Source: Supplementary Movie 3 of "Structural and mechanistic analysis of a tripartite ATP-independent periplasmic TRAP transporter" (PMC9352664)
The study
The authors examine HiSiaPQM, a sialic acid transporter from Haemophilus influenzae made of a soluble substrate-binding protein (P-domain) and a membrane part (QM-domains). They study its structure and how the parts meet, using purified proteins and growth assays.

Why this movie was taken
It compares QM variants. There are no cells: unlabelled QM sits in a DOPC bilayer on glass, and wild-type P-domain carrying the dye AF-647 (about 100 pM) is in the solution above. TIRF microscopy excites only a thin layer at the glass, so white spots report labelled P-domain at the bilayer. Seven panels: top row QM R484E, R30E, S356Y, E429R; bottom row D304A, D521A and wild type (wt). The first four changes are at the proposed P-facing side, D304A and D521A at the assumed sodium sites. All have sialic acid (Neu5Ac +) and no blocking antibody fragment (VHHQM3 -). Exposure was 10 ms per frame; no clock is printed and playback speed is not stated. Scale bar 3 µm.

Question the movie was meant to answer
How does each QM change affect, if at all, the appearance of P-domains at the bilayer compared with wild type?

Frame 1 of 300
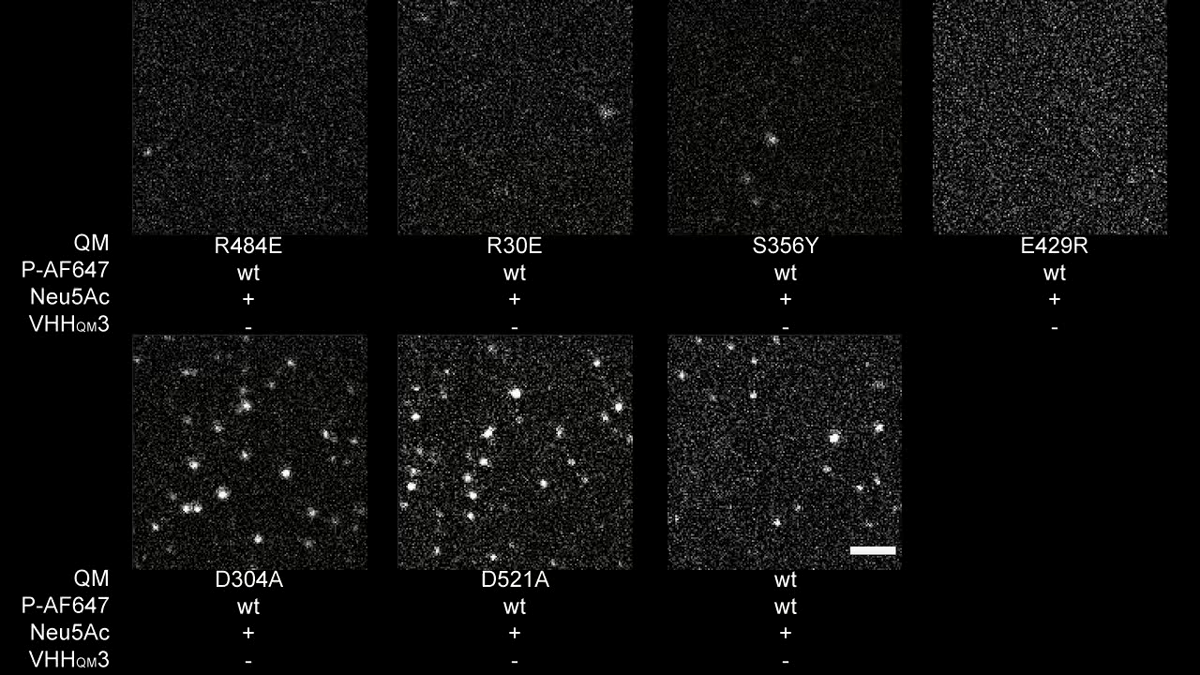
HiSiaPQM lets *Haemophilus influenzae* scavenge sialic acid. In the cell, the soluble P-domain captures Neu5Ac in the periplasm and closes around it, then docks on QM in the inner membrane. QM carries the sugar inward, powered by a sodium gradient rather than ATP; by analogy with related transporters, it probably moves like an elevator. Here only the docking step is rebuilt: unlabelled QM sits in a DOPC bilayer, with Neu5Ac and very dilute AF-647 P-domain above. A P-domain free in solution moves too fast to form a sharp spot in 10 ms, so a compact spot probably marks one slowed at the membrane, whether on QM or stuck to lipid or glass.

Already P-domains occupy the bilayers very unevenly. About twenty or more spots appear with D304A and D521A, and somewhat fewer with wild type, so losing a presumed sodium-site aspartate does not prevent P-domain from gathering there. With the P-facing changes, R484E and R30E show about one clear spot each, S356Y a few, and E429R none that stands out from grain, as expected if these residues help form the docking surface. However, QM density is invisible, and one frame cannot separate frequent arrivals from long stays.

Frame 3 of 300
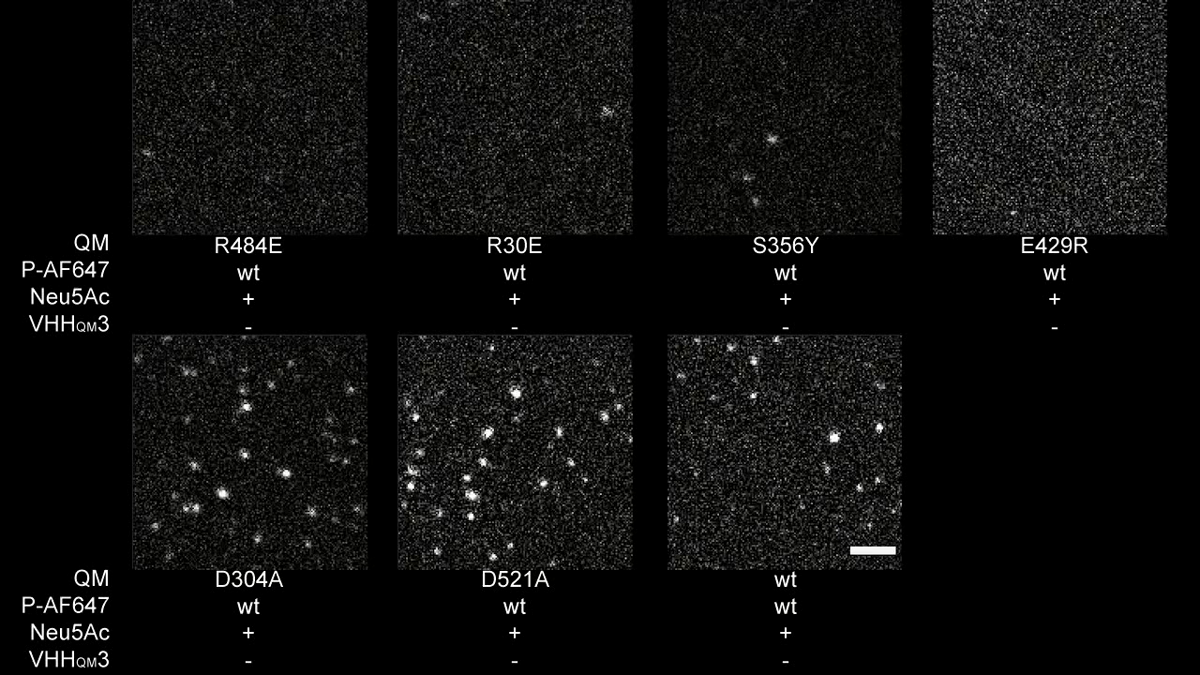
Most P-domains hold their places over these three exposures, so the spots are molecules retained at the bilayer rather than chance passers-by. With D521A, D304A and wild-type QM, the brightest spots return at essentially the same positions. A free protein this size would probably diffuse a micrometre or more in about 20 ms, if the exposures are consecutive. They barely wander sideways either, so the QM beneath is probably slow or pinned near the glass, though P-domains stuck to glass would look the same.

A few do turn over. One wild-type P-domain in the lower part of its field fades and is gone by the third exposure, and one at the upper edge of the D521A field dims away over the same steps. Unbinding is one explanation; bleaching or blinking of the dye is another.

The ranking holds: S356Y keeps its few spots, R30E its one, R484E's weakens, and E429R shows only faint flickers at differing places, not clearly above noise.

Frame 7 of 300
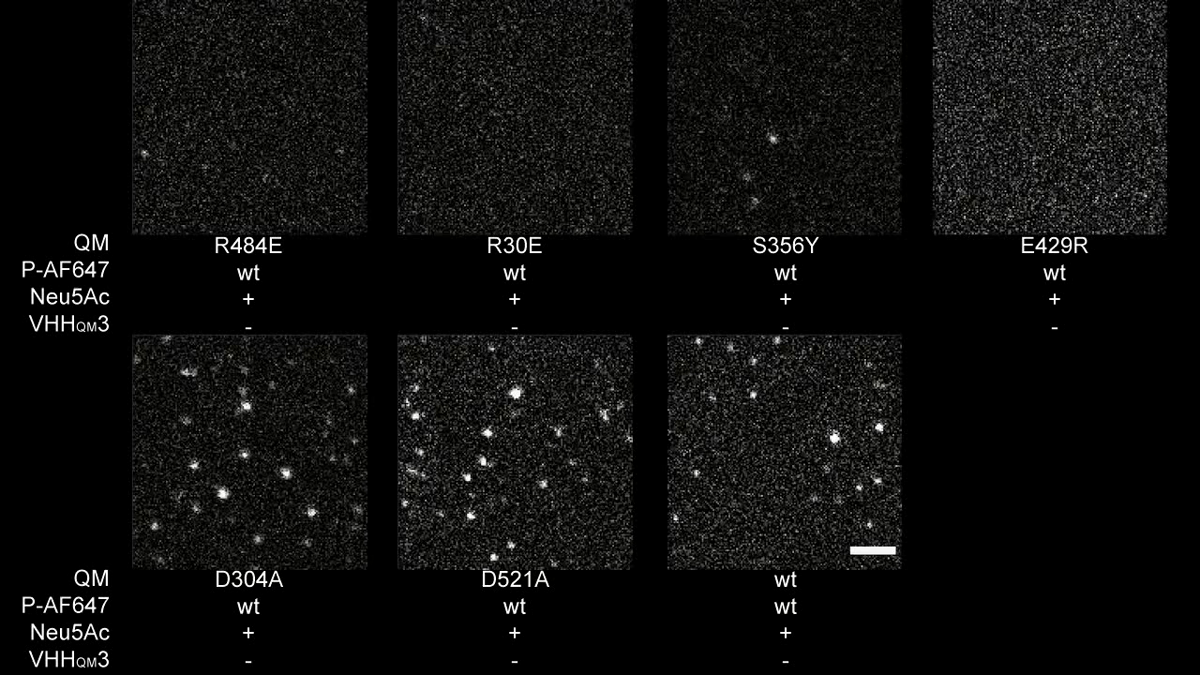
P-domain occupancy is now turning over one molecule at a time while most stays continue, so the bilayer population looks like a balance of arrivals and losses. With D521A, a bright P-domain in the middle of a short column of three holds through the sixth exposure and is gone in the seventh, while its neighbours remain. So abrupt a loss fits one molecule unbinding or one dye bleaching. With wild-type QM, one P-domain near the left edge vanishes early, and another site lower in the field flickers faintly before brightening; that could be rebinding to the same QM or dye blinking.

R30E's only clear P-domain dims and is lost by the fifth exposure, leaving just a dim signal that has stayed at one place near the upper-left corner since the first exposure. R484E's edge spot and S356Y's three persist, which tempers my earlier remark that R484E's was weakening. These P-facing changes therefore do not rule out long stays, though the few survivors may be stuck nonspecifically. E429R still shows no convincing P-domain.

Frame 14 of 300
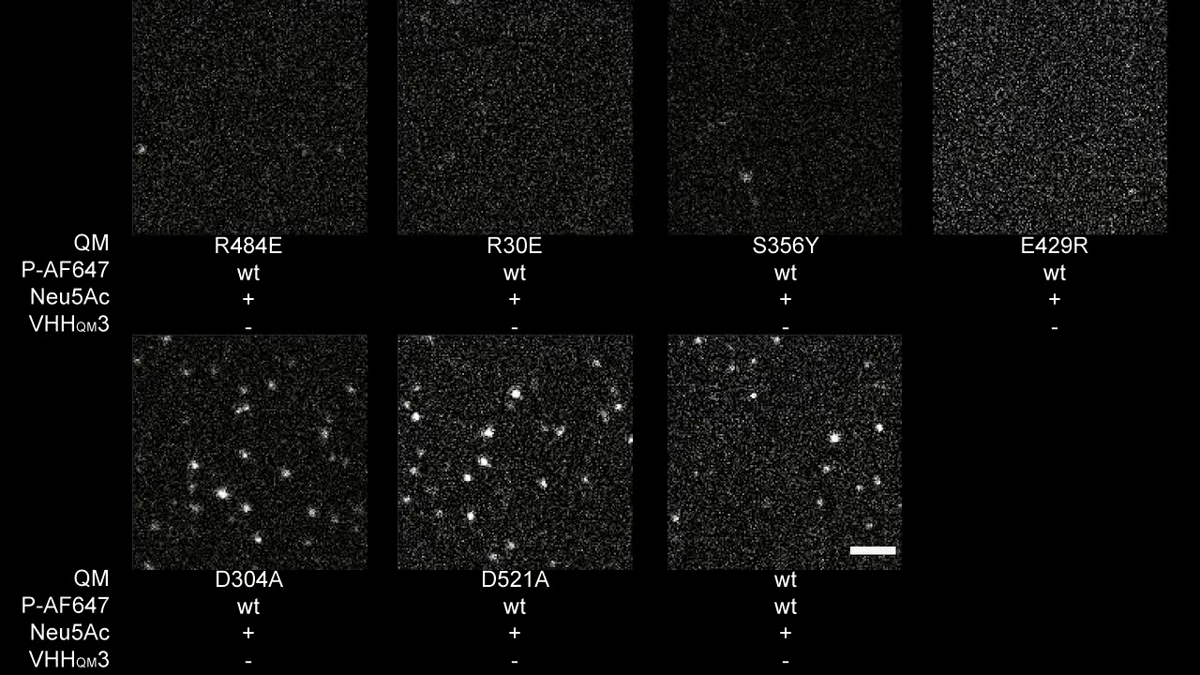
P-domains at the permissive bilayers keep exchanging or switching without a clear change in overall occupancy. D521A's P-domain near the upper right was bright at first, sank to a weak, unsteady signal over frames 3 to 10 and is stronger again by 14, always at one position. Recovery in place fits a dye leaving a dark state better than a new arrival. D304A's bright upper-central P-domain holds until frame 13, then drops to about half its signal, while a new one appears below centre in 13 where nothing stood out before. The brightest wild-type P-domain persists, but a weaker one toward the left fades.

S356Y loses its brightest P-domain around frames 11 to 12, leaving one clear spot and a weaker neighbour, with no lasting replacement. Arrivals are therefore probably rarer there than with wild type, though so few molecules make this tentative. R484E's edge P-domain remains but its position shifts by a few tenths of a micrometre, so its partner may be mobile. R30E keeps only the dim fixed signal at upper left, and E429R shows a faint spot in 13 and 14.

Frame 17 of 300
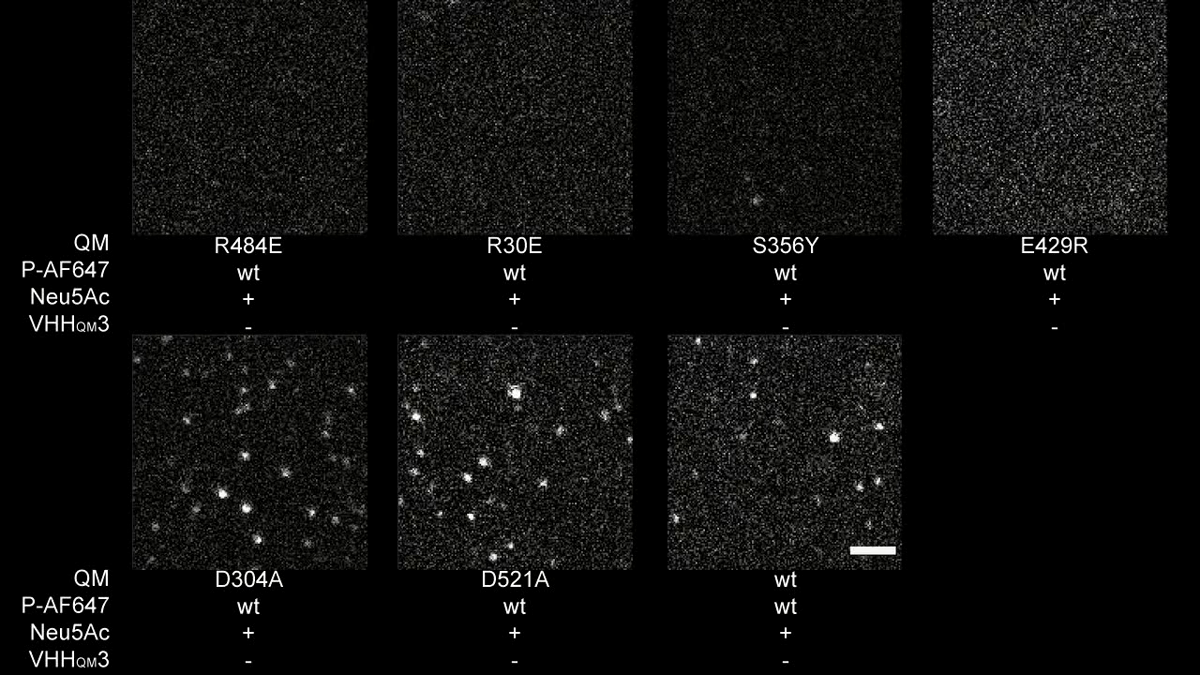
P-domain exchange continues without visibly refilling the weak binders, which now hold very few. R484E's last clear P-domain, the long-lived one at the field edge, shifts inward by roughly half a micrometre by frame 16 and nearly drops out in 17. It has changed position over several exposures, so it was probably riding a mobile partner or lipid rather than fixed to glass; one dim exposure cannot tell a dark dye from departure. S356Y's main P-domain dims sharply while its neighbour remains, so dye blinking is possible.

E429R needs a small correction: a faint signal present from frame 13 recurs near one place through 16 and dims in 17, so a brief P-domain visit is plausible.

With D521A, a bright mid-field P-domain is gone by frame 16, and others toward the right brighten and fade within a frame or two. D304A loses a left-sided P-domain early, while wild type gains one briefly. Their longest-lived P-domains stay put, so these bilayers seem to host both short and long stays.

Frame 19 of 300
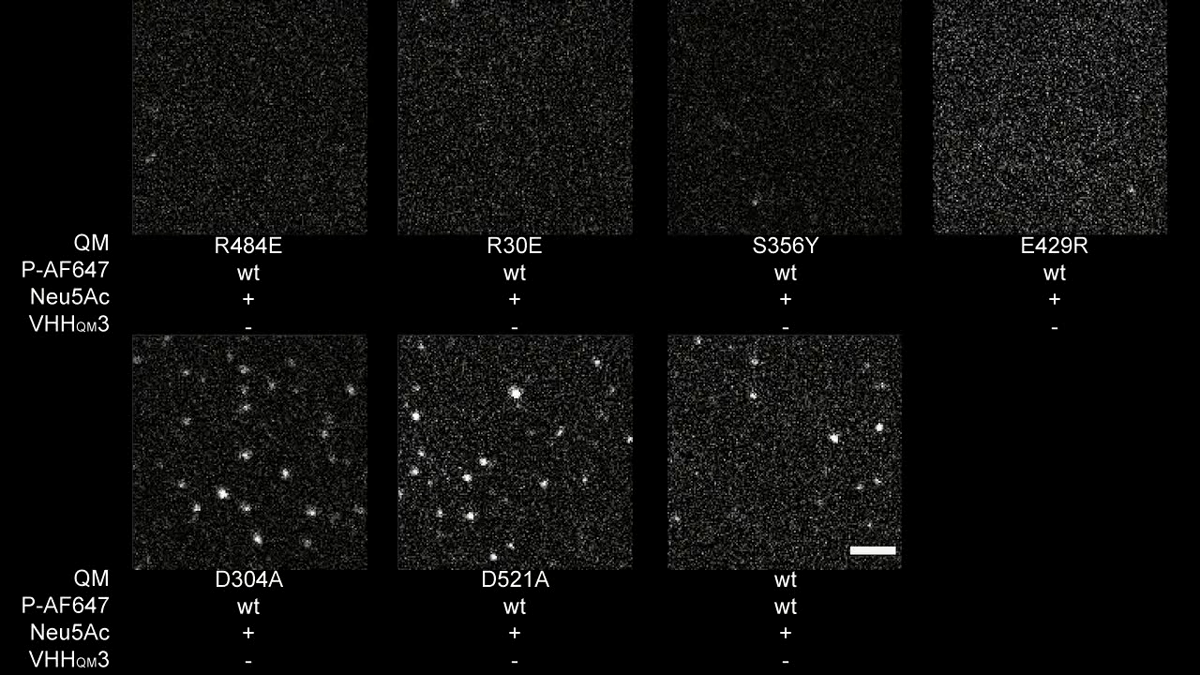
P-domains still reach the weak-binding bilayers, but rarely, so these P-facing changes probably make productive docking less likely without abolishing every encounter. With E429R, a compact P-domain signal holds one position through frames 18 and 19, beside the spot where the faint signal of 13 to 16 lay. One P-domain that dimmed around 17 would explain both, making this the best candidate yet for a short stay there, though it could also be nonspecific sticking. R484E's edge P-domain is clear again in 18 and lies about a quarter of a micrometre inward in 19, so its loss in 17 looks like a brief dark spell in a slowly wandering molecule. S356Y keeps one P-domain; R30E shows only its dim fixed signal.

The permissive bilayers keep exchanging. With D521A, a right-sided P-domain flares in frame 18 and is gone in 19, while another nearer the upper right strengthens. A D304A P-domain brightens briefly at lower left. Wild type's brightest P-domain dims in place, by roughly a quarter since frame 17, more like changing dye emission than departure.

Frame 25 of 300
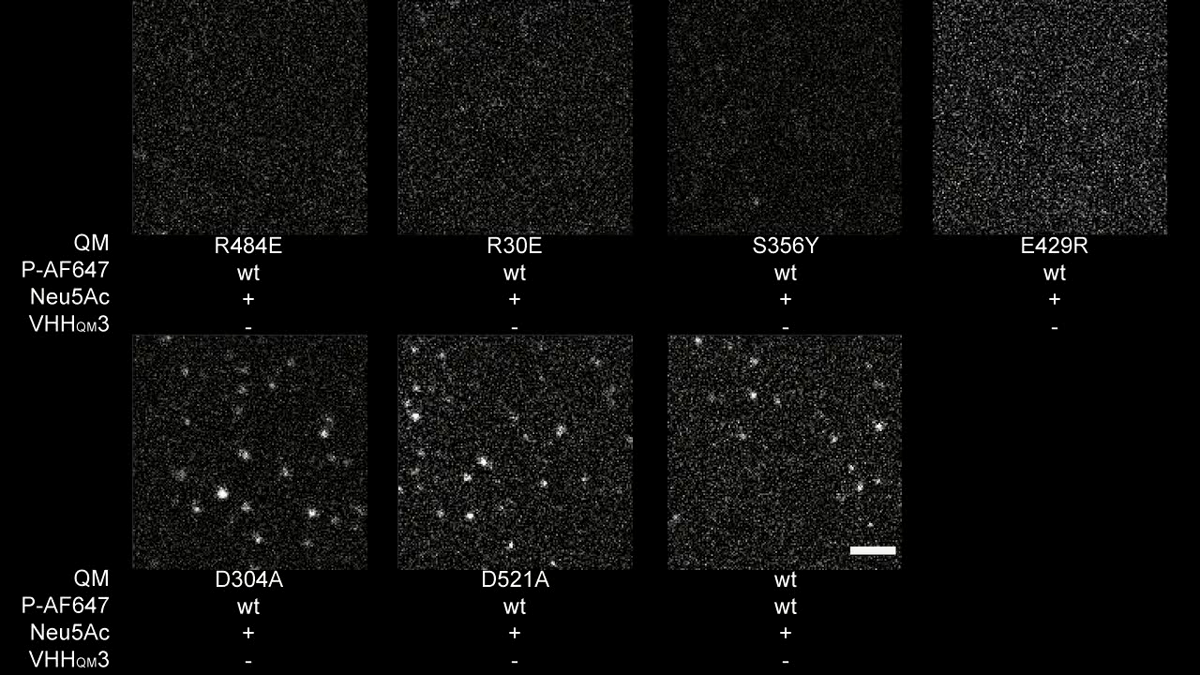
P-domain signal still turns over on the permissive bilayers, where a single site can now be seen to empty and refill. With wild-type QM, the brightest P-domain toward the right is dark in frame 22 and faint in 23, then a weaker signal returns at the same place in 24 and 25. This could be the dye blinking or a second P-domain docking on the same QM. Other wild-type P-domains settle on the left from frame 23 and on the right from 23 to 24, and a weaker one appears in 24.

D521A's brightest P-domain is strong through frame 23, dim in 24 and gone in 25. Loss partway through exposure 24 would explain that intermediate step; so would successive bleaching of two dyes, if this spot carries more than one. D304A keeps most of its P-domains.

E429R's visitor fades over 21 and 22 and is lost in 23 to 24. Counted from frame 13, with a dim spell at 17, it stayed about ten exposures and wandered by about half a micrometre. R484E's edge P-domain remains strong through 24 and dims in 25, S356Y's last one keeps its place, and R30E shows only its dim fixed signal.

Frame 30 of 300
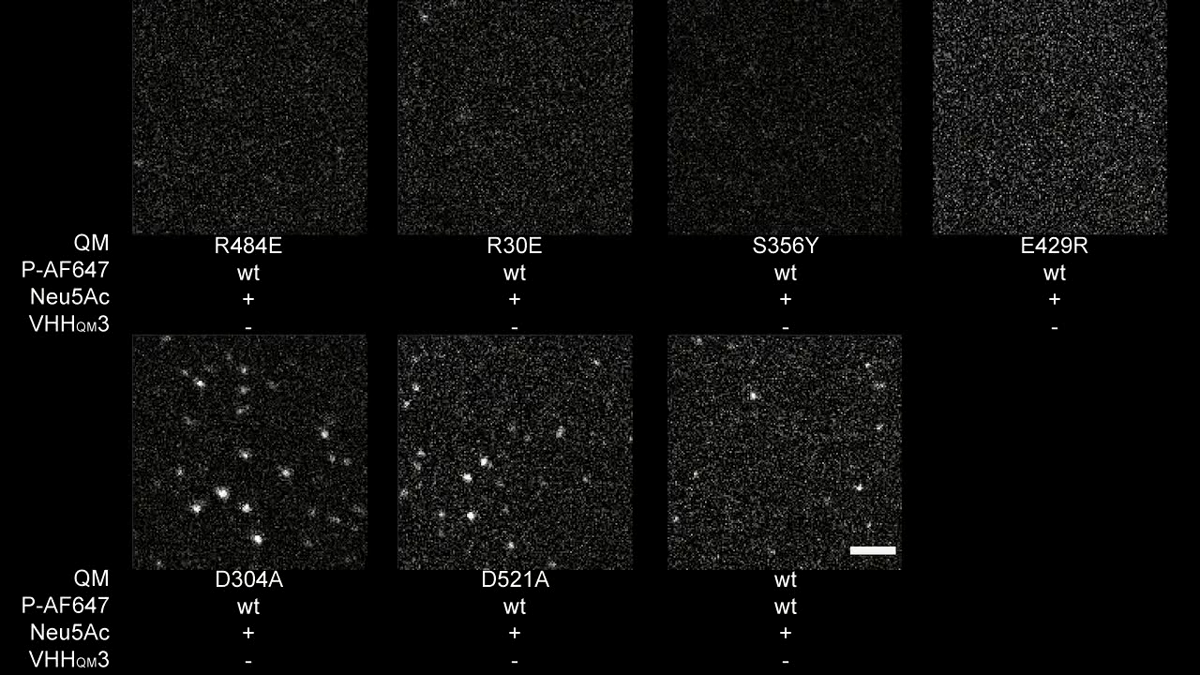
P-domain can persist on a weak-binding bilayer while wandering. R484E's edge molecule dims in frames 25 and 26, is bright in 27 and 28 and remains visible in 30, nearer the field edge than at the start. A signal that shifts like this, with no dark spell longer than about one exposure, is probably one P-domain on a mobile partner or lipid rather than repeated docking at one site. R30E's dim fixed signal at upper left, there since frame 1, briefly brightens in 30; changing dye emission explains that as well as a new visitor. S356Y's last P-domain holds through 29 and is lost by frame 30, and E429R shows none.

On wild-type QM, the P-domain left of centre since frame 23 disappears abruptly at 28, a stay of about five exposures. Fewer wild-type P-domains stand out at frame 30 than at 25, but such small numbers could reflect chance or bleaching. With D521A, a right-of-centre P-domain dims sharply after 27, leaving a weak signal, and a left-sided one goes dark in 30. D304A gains one at upper left by 29, so signals still come and go with either presumed sodium-site aspartate missing.

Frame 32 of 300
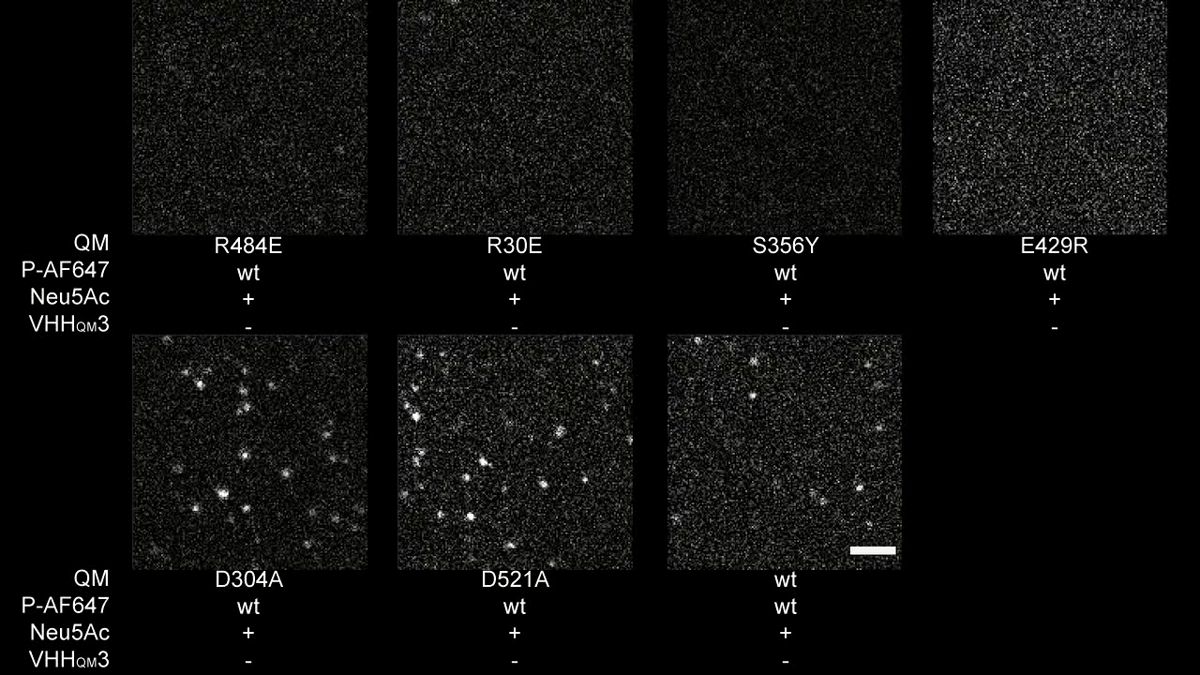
P-domain signals recover on D521A over these two exposures, mostly where P-domains already sat. The left-sided one that went dark in frame 30 is back at full strength in 31, and the right-of-centre one that had dimmed from 28 to 30 is bright again at its old position. Both hold in 32, while a weak upper-left signal, faint earlier, strengthens. Full recovery in place within one to three exposures favours dyes leaving dark states over fresh capture, so this rise need not mean new docking.

D304A tips the other way: its bright lowest P-domain dims in 31 and is almost gone in 32, and one on the right fades to a remnant. Departure partway through an exposure or bleaching could explain the first. Wild type regains a dimmed P-domain near the top by 32, so opposite swings among variants this soon probably reflect dye switching and chance in small numbers.

R484E's wandering P-domain reaches the field edge in 31 and is absent in 32, so it may have left the view rather than unbound. R30E's dim fixed signal falls back to its earlier level, and S356Y and E429R show no convincing P-domain.

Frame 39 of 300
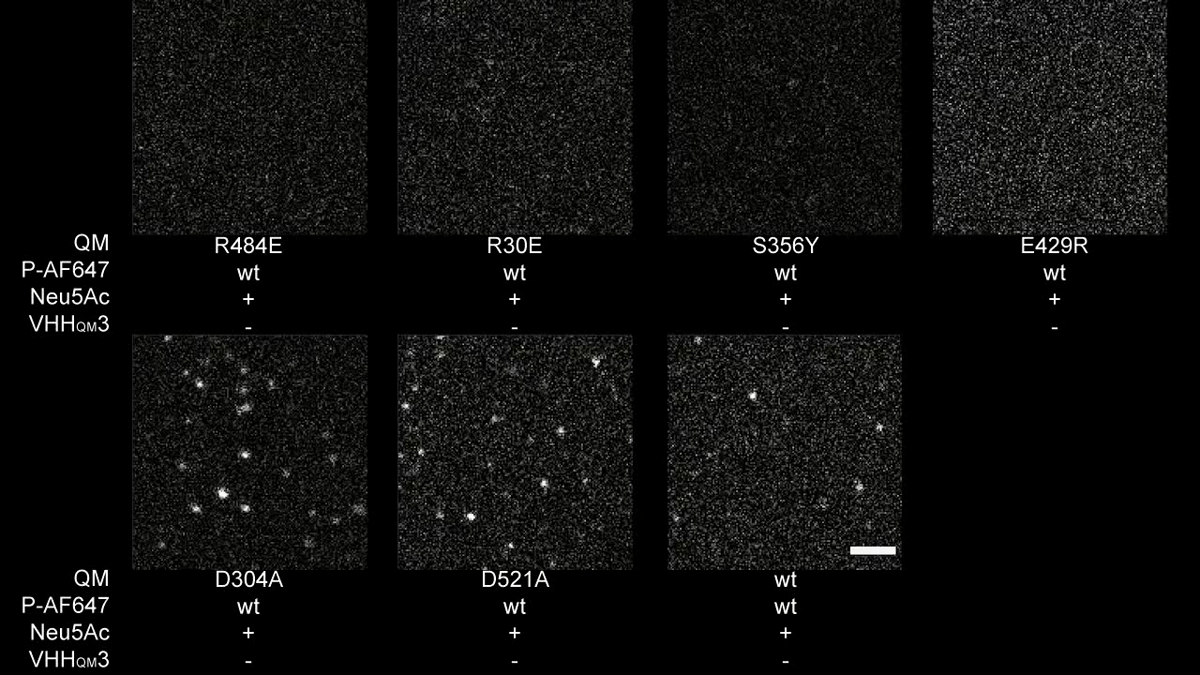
P-domain is now lost from D521A faster than its dyes recover or replacements arrive. Two neighbouring P-domains near mid-field part separately: the lower-left one is lost by frame 35, while the brighter one holds through 37 and drops to a faint remnant in 38. The bright P-domain near the left edge dims in 35, is strong from 36 to 38 and goes dark in 39, as it did for one exposure in 30. Such brief gaps with full return favour dye blinking, though rebinding to the same QM remains possible. Capture may continue too: the upper-right signal strengthens, and a weaker P-domain settles above centre in 38–39.

Wild type loses one of its two upper P-domains by 37 while the other persists, and a lower-left one brightens and weakens in place. D304A keeps its brightest molecules, but one right of centre dims to a remnant in 38 and 39. R30E and S356Y show faint signals in 39, too weak to call docking; R484E and E429R show no convincing P-domain.

